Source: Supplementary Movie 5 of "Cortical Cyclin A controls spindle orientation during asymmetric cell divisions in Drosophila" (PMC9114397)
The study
The authors film sensory organ precursor (pI) cells, which divide asymmetrically within the plane of the epithelium in the pupal notum, and ask how the cell cycle factor Cyclin A (CycA), planar cell polarity (PCP) and spindle orientation are related.

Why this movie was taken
It is part of a set testing whether individual PCP components affect where CycA is found. The pupa is mutant for diego (dgo308/dgo380), a core PCP gene, and was filmed live at 16-17 h after pupal formation. CycA is tagged with eGFP at its own gene (CRISPR knock-in), so brightness reports CycA. The file is a single grey panel without labels, clock or scale bar; the listed genotype includes no separate nuclear marker. A pI cell is followed, but it is not marked. Posterior is to the right. The general methods give z-stacks with 1 µm steps every 3 min; the interval for this file is not stated.

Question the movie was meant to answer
Where in the pI cell is CycA located over time when dgo function is lost?

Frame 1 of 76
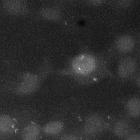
A sensory organ precursor (pI) cell sits among epidermal cells in the plane of the pupal notum, where it will normally divide along the anterior-posterior axis into two unlike daughters, pIIa (posterior) and pIIb (anterior). Planar polarity orients that division: in wild-type cells, Frizzled and Dishevelled gather at the posterior apical cortex and Van Gogh and Prickle at the anterior, and Frizzled/Dishevelled help align the spindle. Diego is a core partner that supports the Frizzled/Dishevelled side. CycA, better known for binding Cdk1 and promoting mitotic entry, is destroyed as mitosis proceeds. The experiment asks whether CycA takes up a particular place in the pI cell without normal Diego.

The probable pI cell is the central one, and it holds much more CycA-eGFP than its neighbours. CycA fills a smooth, round domain about as large as the neighbours' dimmer ones, with a faint halo and a weak extension toward the anterior that are probably cytoplasm, so the domain is most likely an intact nucleus. That fits late G2 or prophase, though one frame cannot separate them. No cortical crescent is evident at either pole. Two small foci lie over the nucleus and another just outside; their identity is unknown, and similar specks elsewhere caution against calling them centrosomes.

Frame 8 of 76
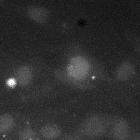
The pI cell stays before mitosis and keeps CycA mainly in its nucleus. The CycA-rich domain remains round and bounded, so the envelope has probably not broken down, and most CycA has not been destroyed. The nucleus is a little dimmer against a slightly broader cytoplasmic haze. Some CycA may be shifting into the cytoplasm, but several neighbouring nuclei fade too, so bleaching or focus is an equally good explanation. Without normal Diego, CycA still forms no clear crescent.

Two neighbours have probably entered mitosis already. A posterior-lateral nucleus gives way within one frame to a wide haze that is then lost, and an anterior-lateral one does the same three frames later, as expected if the envelope opens and CycA is then destroyed.

The foci near the pI nucleus are mobile: two on its posterior-lateral side draw together and separate repeatedly, and only one is distinct now. They could be vesicles, CycA puncta or centrosomes that have not begun to separate. The intense round body beside the anterior neighbour appears only now, and is perhaps a passing hemocyte or autofluorescent debris.

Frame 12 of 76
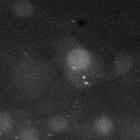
The anterior neighbour has probably entered mitosis ahead of the pI cell. Its nucleus first stands out as a round, compact CycA-rich domain, then loses its boundary within one frame as CycA spreads through a much wider area, leaving only a faint haze now. That is what envelope breakdown would produce as nuclear CycA mixes into the cytoplasm, and the later fading fits CycA destruction in early mitosis, though dilution or a focus change may contribute. The bright body beside it had already gone before this, consistent with a passing particle.

The pI nucleus stays bounded and CycA-rich, so its envelope probably remains intact. It now sits off-centre, with a clearer cytoplasmic haze beside it, perhaps reflecting some CycA export before breakdown. Neither pole shows a CycA crescent, so this frame gives no evidence of cortical CycA, although enrichment might appear only after breakdown. Two foci now lie in this cytoplasm on the same side of the nucleus, with another at its edge, still unlike separating centrosomes.

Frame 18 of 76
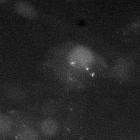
Another neighbour, lateral and posterior to the pI cell, has probably entered mitosis. Its compact, CycA-rich nucleus gives way within one frame to a haze about twice as wide, and a frame later that haze is almost gone. The repeat of the anterior neighbour's sequence strengthens the reading of envelope breakdown followed by rapid CycA loss, though with no chromatin marker this remains an inference. In the wild-type notum too, epidermal cells next to a precursor divide before it does, because Delta from the precursor raises Notch signalling in them (PMC4958321).

The pI cell has not taken that step. Its nucleus stays round, bounded and as CycA-rich as before, so it is most likely held in G2. A weak cytoplasmic pool surrounds the nucleus, reaching to both sides, but no crescent marks the anterior or posterior cortex, so CycA shows no planar bias here.

Three foci persist, with two now at the nuclear rim and the third just beyond. They regroup on one side of the nucleus without settling into an opposed pair.

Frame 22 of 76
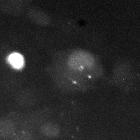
The pI cell is still before mitosis, with no clear change in how it partitions CycA. Its nucleus stays round and bounded and holds its signal to within a few percent through this interval, so there is no sign of export or destruction and the envelope is probably intact. The cytoplasmic haze persists. It was drawn out to a point toward the posterior earlier and now has a more rounded edge, a possible first sign of mitotic rounding that needs later frames to confirm.

The cytoplasmic CycA lies mostly to one side of the off-centre nucleus and forms no anterior or posterior crescent. The three foci keep rearranging within it, without separating to opposite sides of the nucleus.

An intense body again appears within one frame anterior to the pI cell, where no comparable CycA signal preceded it, supporting a passing hemocyte or debris.

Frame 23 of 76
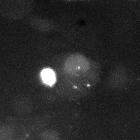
The pI cell holds its nuclear CycA pool and has not entered mitosis. Its nucleus is still round and close to its earlier brightness, with a sharp boundary against the cytoplasmic haze, so CycA shows no clear exchange between compartments. The haze still forms no crescent at the anterior or posterior cortex. One focus now overlies the nucleus while the other two remain together beyond it, so they are still not separating to opposite poles.

The intense body, if it is the same one, has travelled more than a nuclear diameter toward the pI cell in one frame, now with a small point at one end. Epidermal nuclei shift far less, so it is not an epithelial cell holding CycA. A hemocyte crawling beneath the epithelium fits best, its signal perhaps from autofluorescent contents, although drifting debris remains possible. Its approach produces no visible CycA change in the pI cell.

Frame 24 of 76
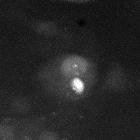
The pI cell has still not entered mitosis: its nucleus stays round and CycA-rich, with one focus over it, so the envelope is probably intact and the CycA pool neither released nor destroyed. The surrounding haze looks broader and fainter and now reaches toward the anterior, but it forms no cortical crescent. The nearby body makes such weak signal hard to assign to pI cytoplasm.

The intense body, if the same one, has again moved more than a nuclear diameter and now overlaps the pI cytoplasm beside the nucleus. The nucleus barely shifts and is not dented, so the body more likely passes at another depth, perhaps beneath the epithelium, than enters the cell. Its smaller, elongated and mottled form would suit a crawling hemocyte with granular contents, though debris is not excluded. It should not be read as CycA gathering in the pI cell. The other two foci are no longer distinct, probably hidden by it.

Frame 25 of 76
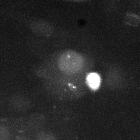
The pI cell remains in late G2 or prophase, with CycA still concentrated in a round, bounded nucleus, so the intense body passed without triggering envelope breakdown or CycA loss. The body has moved on by about its own width toward the posterior side of the cell. The two foci it covered are visible again, still close together in the cytoplasm, which confirms that they were hidden rather than lost. Their survival supports passage at a different depth, probably by a hemocyte, though debris remains possible. Its larger, more uniform form may reflect better focus or a shape change. Lying near the posterior side, it could be mistaken for polarized CycA, but it is compact and travelling, not a cortical crescent.

The nucleus shifts by a fraction of its diameter, slightly more than its neighbours, perhaps through nuclear movement or a gentle push. The third focus still overlies it, so the foci are not visibly taking up opposite anterior and posterior positions.

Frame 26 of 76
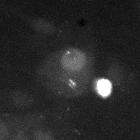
The pI cell still holds most of its CycA in an intact nucleus, but its cytoplasmic pool is now easier to see. The faint haze forms a broad, roundish area with the nucleus off-centre in it. This modestly supports the mitotic rounding suspected earlier, although the bright body's departure and a focus change could also make weak cytoplasm more visible. The haze still forms no anterior or posterior crescent.

The nucleus shifts slightly, but nearby nuclei move in much the same direction, so most of this is probably tissue drift and not a push from the body. That body travels on posteriorly by less than its own width, leaving the pI cell unchanged.

The lone focus now sits at the nuclear rim, while the other two have closed into one cluster across the nucleus. This is the nearest the foci have come to lying on opposite sides, but they lie along a lateral axis and the cluster is away from the nucleus, so calling them centrosomes would be premature.

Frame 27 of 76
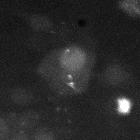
The pI cell is still before envelope breakdown, with CycA concentrated in a round nucleus. The nuclear edge is softer and the cytoplasm is slightly clearer than a frame ago. A little CycA may be leaving the nucleus as prophase advances, but refocusing could do the same, and a sharper edge returned after the last such dip. The cytoplasmic CycA now shows much of the cell outline, which still tapers toward the anterior, so mitotic rounding is incomplete at best. It fills the cytoplasm diffusely, with no crescent at either pole.

The clustered foci have separated again, one moving nearer the nucleus while the lone focus stays at the rim. This reversal weakens the hint of an opposed centrosome pair and suits motile vesicles better.

The intense body moves on, away from the pI cell, by more than its own width, as a hemocyte might. A broad, mottled patch appears abruptly at the posterior-lateral edge of the field, perhaps another passing cell; such sudden arrival argues against gradual CycA accumulation in an epidermal nucleus.

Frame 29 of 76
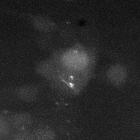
The pI cell remains before envelope breakdown, since CycA still fills a round nucleus and shows no abrupt spread or loss. Nuclear CycA is as bright as before or slightly brighter, and the cytoplasm brightens too, so the cell may still be accumulating CycA. The cytoplasmic pool tapers toward the anterior and comes to a blunter point on a lateral side, so the cell keeps an angular outline and the rounding suggested earlier is not supported.

A short, thin line of CycA has appeared on that lateral side, running anteriorly from the outer of the paired foci. It spans over half a nuclear diameter. This is the first candidate for cortical CycA: in wild-type precursors CycA gathers along the apical-posterior cortex at the end of G2 (PMC12084343). Here the line lies lateral rather than posterior, and a membrane tubule cannot yet be excluded.

The posterior neighbour's nucleus becomes brighter and sharper-edged in the last frame. Several other neighbours looked like this just before probable envelope breakdown, so it may be nearing mitosis. The intense body vanishes within one frame, again suiting a passing cell or debris.

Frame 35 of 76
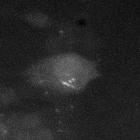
The pI cell now moves CycA toward its cytoplasm and cortex. Over six frames the nucleus goes from about 2.6 to 1.9 times as bright as the cytoplasm, until it is only a soft round domain within a well-filled cell. The cell's total CycA signal rises by about a tenth, so new accumulation accompanies export, and bleaching cannot explain the change. The pace suggests export or a leaky envelope, not abrupt breakdown. The cell lengthens along the anterior-posterior axis to tapered ends, so it has not rounded.

The lateral line of CycA persists through every frame and thickens as the neighbouring foci close on it. That rules out a motion streak and makes a cortical crescent the best reading, though a tubular compartment is not excluded. It sits well to the side of the posterior pole, where wild-type precursors carry theirs.

The posterior neighbour did probably enter mitosis: its sharp nucleus gives way within one frame to a wide haze, soon lost. The brief spot that follows there is probably a passing particle. The lone focus fades from view.

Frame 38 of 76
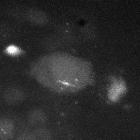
The pI cell now carries a distinct band of cortical CycA. The foci and short strands on the lateral side merge into one continuous, gently curved line almost as long as the nucleus is wide, most likely a CycA crescent. It appears inset from the cell outline, as crescents also do in control precursors at this stage, where the apical surface that bears them projects inside the wider cell body. CycA therefore still reaches the cortex without normal Diego, but the crescent faces mainly one lateral side, leaning toward the posterior, instead of the posterior pole.

The cell may be starting to change shape. Its pointed ends draw in within one frame, leaving a smoother oval still longer along the anterior-posterior axis.

CycA keeps evening out between compartments: the nucleus is now about 1.6 times as bright as the cytoplasm and its edge is hard to trace. Most CycA has been redistributed but not destroyed. Two brighter bodies arrive abruptly, one anterior and one posterior, and are probably passing hemocytes.

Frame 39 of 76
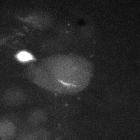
The pI cell keeps its lateral CycA crescent. The bright line is as long as before and curves along one lateral side of the central domain, facing posterior-laterally rather than the posterior pole. Its persistence in place while the mobile foci have gone supports a cortical pool over a drifting vesicle. In wild-type precursors this recruitment depends on Dishevelled and Meru (PMC12084343), so some Dishevelled activity probably survives the loss of Diego.

The cell is reshaping unevenly. Its posterior side forms a smooth, convex curve, while its anterior end is still drawn out and faint. CycA remains spread through the whole cell, with only a slightly brighter, soft-edged central domain, so much of it is still cytoplasmic and it has not been largely destroyed. The thicker posterior part of the cell looks brighter than the thin anterior end, but no band follows the posterior cortex itself.

The anterior body moves about half its length or more toward the pI cell and the posterior one vanishes, again suiting passing hemocytes.

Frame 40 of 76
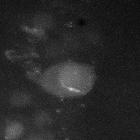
The pI cell is still before envelope breakdown, with its nucleus probably intact although much of its CycA is cytoplasmic. A round domain in the posterior half is slightly brighter than the cytoplasm and has a traceable anterior edge, so CycA has not fully evened out. CycA looks brighter throughout while the cell's outline shrinks and its total signal stays the same, so compaction of the cell explains the brightening. The anterior end stays faint and drawn out, so the cell has not yet rounded.

The crescent holds its lateral position as the cell compacts and now lies nearer the margin, with its brightest part toward the posterior and a fainter tail toward the anterior. This favours attachment to the cortex over a compartment wrapped round the nucleus.

A lateral neighbour toward the anterior becomes brighter and more sharply bounded in this frame, the look several neighbours had just before their probable envelope breakdown, so it may be nearing mitosis. The intense body disappears within one frame, again suiting a passing hemocyte.

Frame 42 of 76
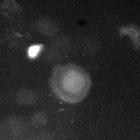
The pI cell now rounds up decisively, and its CycA crescent comes to lie on the cortex. The drawn-out anterior end retracts by the next frame, leaving a nearly circular cell about a fifth smaller in outline, as expected of a cell whose cortex stiffens while it loosens from its neighbours in prophase.

In the first rounded frame the bright line follows the lateral margin as a compact arc about twice as bright as the anterior margin, confirming a cortical crescent without normal Diego. It is turned close to a right angle from the posterior pole, so polarity exists but is misaligned. One frame later it weakens into a thin rim along the lateral and posterior edge.

CycA also regains a clear central domain as the crescent fades, the nucleus brightening by about a third. The envelope is therefore probably intact, and import is beginning.

The lateral neighbour toward the anterior probably enters mitosis: its compact nucleus spreads into a wide haze within one frame. The intense anterior body is probably another passing hemocyte.

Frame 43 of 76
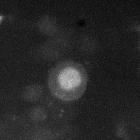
The pI cell has concentrated CycA sharply in its nucleus, probably in late prophase just before envelope breakdown. Within one frame the central domain brightens by about 30% and becomes compact and clearly bounded while the cytoplasm dims by about 20%. These opposite changes suggest rapid nuclear import; in other animal cells, cyclin B1-Cdk1 enters the nucleus quickly at this stage, and control precursors in this study show the same nuclear rise. The neighbours that probably entered mitosis also showed a compact, CycA-rich nucleus just beforehand. The envelope is therefore most likely still intact, and the CycA pool has not been destroyed.

The nucleus also turns mottled, perhaps because condensing chromosomes exclude CycA, although noise and compression could mimic this.

The cell stays round. The lateral crescent has nearly gone: its rim is barely brighter than the cytoplasm. Cortical CycA thus falls as nuclear CycA rises, as also happens in control cells, so the fading is probably part of normal mitotic entry and not a failure caused by losing Diego.

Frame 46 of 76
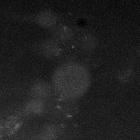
The pI cell has entered mitosis and then destroyed most of its CycA. In the first frame of this interval the compact CycA-rich nucleus loses its boundary and CycA floods the round cell, so the envelope has become permeable. A diffuse brighter centre remains, perhaps CycA held briefly within the spindle envelope that persists in fly mitosis. One frame later CycA is nearly uniform, then the whole cell drops to a faint disc.

Neighbouring nuclei keep their signal and the outline hardly widens, so bleaching or dilution cannot explain this loss. Proteolysis can: in other animal cells, APC/C-Cdc20 starts destroying cyclin A in prometaphase, before the spindle checkpoint is satisfied. The cell stays round and undivided.

The crescent does not re-form at the posterior. A small patch lingers for two frames at the lateral-anterior margin, beside where the crescent lay, and disappears with the bulk pool, so it is probably the crescent's remnant. The foci lateral to the rounded cell lie in neighbouring tissue, so their survival says nothing about the pI cell's own foci.

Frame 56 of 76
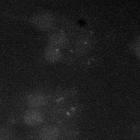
The pI cell finishes clearing its CycA and does not visibly rebuild it. The faint disc is gone within two frames, and the space it filled stays as dark as background through the next eight, while the lateral neighbours keep their nuclear signal. That fits proteolysis running to completion rather than bleaching or a lost focal plane. In other cells APC/C stays active through mitotic exit and into G1, holding cyclin A down, which could explain the lack of recovery here.

No CycA crescent outlasts the bulk pool, so cortical CycA is cleared too and no stable, degradation-resistant fraction is detectable. With CycA gone, nothing outlines the cell: anaphase, the division axis and the pIIa and pIIb daughters cannot be seen, so whether the spindle followed the misplaced crescent is unknown.

The small foci keep regrouping lateral to the emptied space, among neighbours that have kept their CycA. Similar foci occur around control precursors, often in pairs, so they could be neighbours' centrosomes or vesicles and need not resist degradation. The bright anterior-lateral patches come and go, again probably passing hemocytes.

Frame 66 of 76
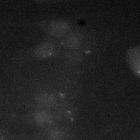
The pI lineage remains without clear CycA. The space left by the pI cell stays as dark as before for the first frames and then gains only a slight, even haze, with no nuclear domain, so neither daughter, if division has occurred, has visibly rebuilt a nuclear pool. In wild type, pIIa and pIIb divide again and would need mitotic cyclins, so this probably reflects continued APC/C activity or an early stage of their next cycle. No signal returns at the lateral, anterior or posterior margins.

Most neighbours keep dim, broad nuclei that drift slightly. One further lateral neighbour probably enters mitosis: its nucleus becomes compact and brighter, then spreads into a faint haze within one frame, as others did earlier.

At the posterior edge, a large, fairly evenly filled cell with a tapered end persists and extends further into view. Its staying power distinguishes it from the brief passing bodies, and its bright, angular look resembles this pI cell before rounding, so it may be another precursor. The small foci still pair, stretch briefly into a strand and scatter.

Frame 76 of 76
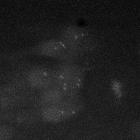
The pI daughters may be starting to rebuild CycA, but the evidence is weak. Two faint, broad domains appear along the anterior-posterior axis. Only the posterior one lies within the space the pI cell filled; the anterior one is more than one and a half cell radii from its centre and is more likely a neighbour's nucleus. Haze rises across the surrounding tissue and more foci become visible, so a change of focus or neighbours moving in explains this at least as well. Neither domain shows cortical CycA.

An anterior-lateral neighbour probably enters mitosis, its compact bright nucleus spreading within one frame. The large cell at the posterior edge loses its tapered end, takes a smooth convex edge and leaves the field. A precursor rounding for mitosis would look like this, though a moving cell cannot be excluded. The mottled body posterior to the lineage is probably another hemocyte.

Without normal Diego, CycA was nuclear, then cytoplasmic with a lateral cortical crescent, then sharply nuclear, diffuse and destroyed. The crescent formed but was turned far from the posterior pole.

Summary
CycA partners Cdk1 to promote mitotic entry and is then destroyed; planar polarity normally orients the pI division. In this *diego* mutant, the pI cell kept most CycA in its nucleus through about frame 29, probably in G2, with a weaker cytoplasmic pool. From frame 29 a line of CycA formed on one lateral side and grew into a crescent by frames 37-41, while nuclear CycA evened out with the cytoplasm. The cell rounded in frames 41-42, the crescent faded, and CycA became sharply nuclear in frame 43. It flooded the cell in frame 44, most likely at envelope breakdown, had mostly gone by frame 46 and was undetectable by about frame 48. Neighbours kept their signal, so proteolysis fits better than bleaching. The site stayed dark to about frame 62, then gained only haze and a faint domain of uncertain origin. Anaphase and the daughters were never seen. If the general 3 min interval applies, the crescent lasted roughly 40 min, rounding came at about 120 min, release at 129 and near-complete loss at 135.

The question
The movie answers this for one cell. Without *diego* function, CycA is mainly nuclear (frames 1-29), then cytoplasmic with a cortical crescent (about 29-42), sharply nuclear (43), diffuse (44-45) and gone (by 48). The crescent is clearest in frames 37-41. In frame 41 it follows the margin of the rounded cell and is about twice as bright as the anterior margin. It lies mainly lateral, roughly 50-85 degrees from the posterior pole, whereas a control precursor's crescent in the same study faced posterior to within about 20 degrees before its nuclear pool peaked. Diego is therefore not required for CycA to reach the cortex as a crescent, but its position was off in this cell. In wild type, CycA gathers at the apical-posterior cortex in late G2 through Dishevelled and Meru (PMC12084343), and in mutants of several other planar polarity genes the pI division axis is randomized (PMC2637423). Without a membrane marker, and with one cell, neither the exact apical position nor how often the crescent is misplaced can be given.

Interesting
1. Recruitment of CycA and orientation of its crescent come apart here. Diego may align Frizzled/Dishevelled without being needed for it to hold CycA. Confidence is high for the crescent, moderate for misalignment. Imaging Frizzled or Meru with CycA in many *diego* cells, and measuring crescent and spindle angles together, would test it.

2. Nuclear CycA rose by about 30% in frame 43 as the cytoplasm dimmed and the crescent disappeared, just before release. Control precursors show the same order. Import could draw CycA off the cortex, or the cortical anchor could be switched off. Confidence is moderate. Photoconverting cortical CycA, or blocking import, would distinguish these.

3. The pI cell held more CycA than its neighbours, yet at least six of them probably entered mitosis before it released its own (by frames 2, 5, 11, 13, 31 and 41). High CycA alone may not trigger entry. In wild type, neighbours also divide first, and lowering String (Cdc25) delays them but not the precursor's first division (PMC4958321), so something besides String level probably sets pI timing. Confidence is moderate, since mitosis was inferred without chromatin. A histone marker with a Cdk1 activity sensor would test it.

